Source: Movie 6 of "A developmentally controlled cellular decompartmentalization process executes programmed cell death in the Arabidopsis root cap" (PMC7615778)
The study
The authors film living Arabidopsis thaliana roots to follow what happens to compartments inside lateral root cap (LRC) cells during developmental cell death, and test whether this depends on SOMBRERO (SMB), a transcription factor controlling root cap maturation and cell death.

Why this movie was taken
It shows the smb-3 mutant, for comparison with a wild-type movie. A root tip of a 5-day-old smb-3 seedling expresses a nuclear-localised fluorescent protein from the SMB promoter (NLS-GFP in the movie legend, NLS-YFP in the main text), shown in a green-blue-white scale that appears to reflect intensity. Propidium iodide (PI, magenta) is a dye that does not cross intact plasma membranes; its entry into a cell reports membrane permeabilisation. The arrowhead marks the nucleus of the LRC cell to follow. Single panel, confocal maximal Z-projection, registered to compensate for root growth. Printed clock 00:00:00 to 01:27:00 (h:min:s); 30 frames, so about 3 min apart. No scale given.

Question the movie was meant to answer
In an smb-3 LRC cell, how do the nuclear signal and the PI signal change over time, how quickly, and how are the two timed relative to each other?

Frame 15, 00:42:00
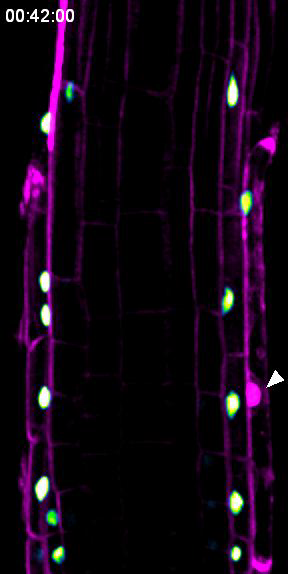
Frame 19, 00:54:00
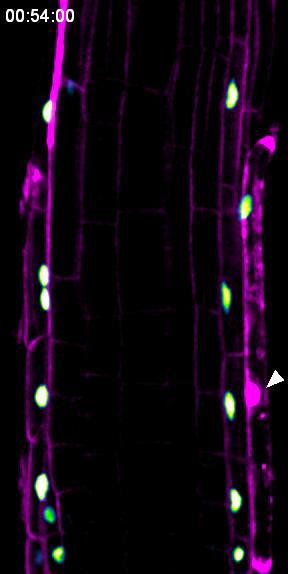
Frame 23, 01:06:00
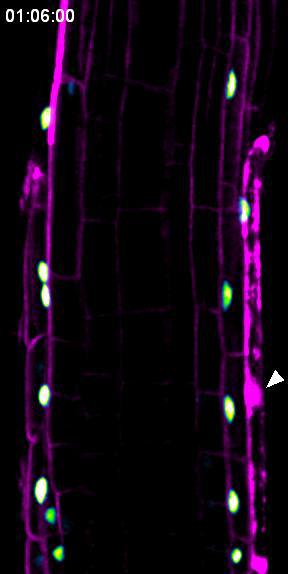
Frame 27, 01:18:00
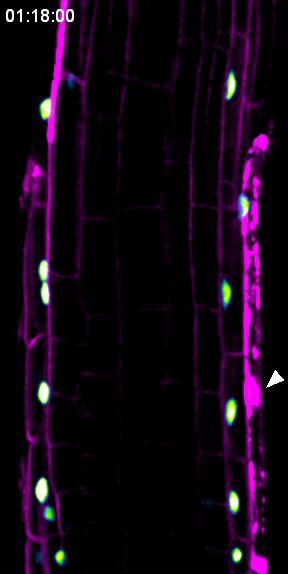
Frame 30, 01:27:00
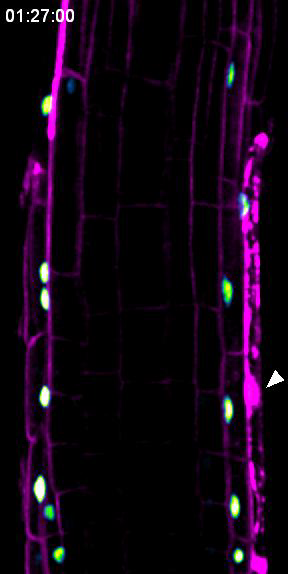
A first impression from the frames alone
The corpse collapses in one step about 35 min after dye entry, with a simultaneous rise in PI. Seen: the cell keeps its width until 60 min. At 63 min its outer side has drawn in, and the stained contents on both sides of the nucleus are abruptly brighter. Adjacent walls and nuclei barely change, so a refocus is unlikely. Inference: plasma membrane permeability alone did not remove whatever held the cell open. A second barrier, most simply the tonoplast, may have failed late. The jump in PI could come from compaction or newly exposed RNA. Membrane failure and vacuolar collapse would then be separable events in smb-3.

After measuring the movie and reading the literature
Dead root-cap cell deflates suddenly after dye entry
In one smb-3 mutant root, a dead root-cap cell nearly keeps its shape for about half an hour after a dye enters it, then narrows and brightens along its length within one three-minute interval; what gave way is not visible in this movie.

Untested first: no vacuole marker is present, so what gave way in this cell cannot be determined, and the nearest test in other movies is mixed.

Seen. The marked root cap cell loses its nuclear reporter at about 18-24 min and takes up PI at about 27-30 min. For the next half hour its outer wall only creeps inward by 1-2 px. Between 60 and 63 min the edge steps inward in 21 of 22 bands along the cell, and in none of 22 in any of 17 other intervals. PI over the corpse rises 28% in the same interval, despite more clipping. Neighbouring walls, nuclei and the rest of the root do not change comparably. The observation is real, in one cell, with slow drift around the main step.

What follows. PI permeability did not by itself deflate this cell. Whether the tonoplast was the last barrier is open. In Movie 7 (smb-3) the reporter fills the cell by 6 min, the cell stays wide, and its edge steps in by about 8 px between 12 and 15 min, so narrowing can follow vacuolar collapse. But in Movie 8 (smb-3) and Movie 4 (wild type) the narrowing falls in the interval of vacuolar collapse, with reporter redistribution confounding the edge. The count is 1 of 3 for separation.

Fig. 3D times vacuolar collapse in 43 smb-3 cells at about -6 to +21 min of nuclear breakdown, against +39-45 min here, which disfavours late tonoplast failure. Two features favour it: the lower lumen stays dark to PI, and bright bodies change position there until the collapse, resembling aggregates in the lace plant vacuole before rupture. I put delayed deflation by leak or buckling at about 45% and late tonoplast failure at about 40%; both are inference. The PI jump is most simply compaction; new binding cannot be tested in a clipped projection.

Known. The paper already treats PI entry and vacuolar collapse as separate in smb-3, usually in the opposite order. Fig. 3A appears to follow this cell but ends before the event; no corpse narrowing is described in the text and legends read. Supplementary figure images could not be opened. The nearest opened result is lace plant, where membrane collapse follows tonoplast rupture by about 20 min. What remains is one timed case of abrupt corpse narrowing long after PI entry. A vacuolar marker with PI and cell width, in many smb-3 and wild-type cells, would decide it.

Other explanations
1. Late tonoplast failure in this cell (first reader's reading), about 40%.
For: 2 of 3 marker cells narrow in the interval of vacuolar collapse (Movie 8: median -2.8 px, 9 of 14 bands; Movie 4: -6.1 px, 4 of 5 bands), although the reporter's move from membrane to lumen exaggerates the edge shift. The lower lumen here stays dark to PI until 60 min, and bodies moving in it vanish at the collapse, as organelle aggregates in the lace plant vacuole stop after tonoplast rupture.
Against: Movie 7 separates the two; none of 43 smb-3 cells in Fig. 3D collapses this late; the lower lumen stays partly dark after the step.

2. External mechanical event (pull from the elongating root, mount shift, drying), about 10%.
For: the paper says smb cells may die by mechanical stress and that corpses are stretched in the elongation zone.
Against: at most 0.1 px lengthwise shift of the corpse and no movement of other tissue at frame 22.

3. Z shift or refocus, about 5%.
Against: neighbouring walls and nuclei unchanged, and the new state lasts the 8 further frames.

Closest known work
PMC3466136 (lace plant leaf PCD, opened in passages): nearest. Same: a late, separate collapse, about 20 min after tonoplast rupture, following the stop of moving aggregates. Differs: plasma membrane collapse in another species, and PI-positivity is a sign of the collapsed stage rather than about 33 min before it. Left as new: abrupt narrowing of a smb-3 root cap corpse about 33 min after PI entry, in one cell.

PMC7615778 (source, opened). Same: smb-3 death with PI entry and vacuolar collapse timed separately. Differs: no corpse width; this cell's figure series ends before the event.

PMC11556792 (smb-3 corpses and fungal colonisation, opened in passages). Same mutant, uncleared corpses with protein aggregates. Differs: no time course of collapse in the passages read.

PMC10980337 (commentary on the source, opened). Orders PI entry before vacuolar collapse; no deflation step.

PMC7604285 (review on cell shrinkage during plant death): abstract only. Fendrych 2014, cited by the source for PI entry and vacuolar collapse in root cap, was not opened and could contain it.

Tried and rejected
Refocus, gain change or registration jump: rejected from neighbour shifts, intensities and frame differences.
Vacuolar collapse from GFP fill in this cell: nothing found, but bleaching and a pH-sensitive reporter make it uninformative.
PI mass conservation: inconclusive because of clipping, limited z range and maximum projection.
Fixed-threshold edges gave outliers in lower bands; replaced by wall half-maximum and by many short bands at two thresholds, which agree.
Movie 1 edge tracking failed on the saturated outline and arrowhead. Movie 4 edges were measurable in only 3-7 bands.
An inward shift of about 0.4-1 px at frame 8 might be turgor loss but is near the noise and not claimed.
My earlier weight on deflation over tonoplast failure was lowered after the band counts in Movies 4 and 8.

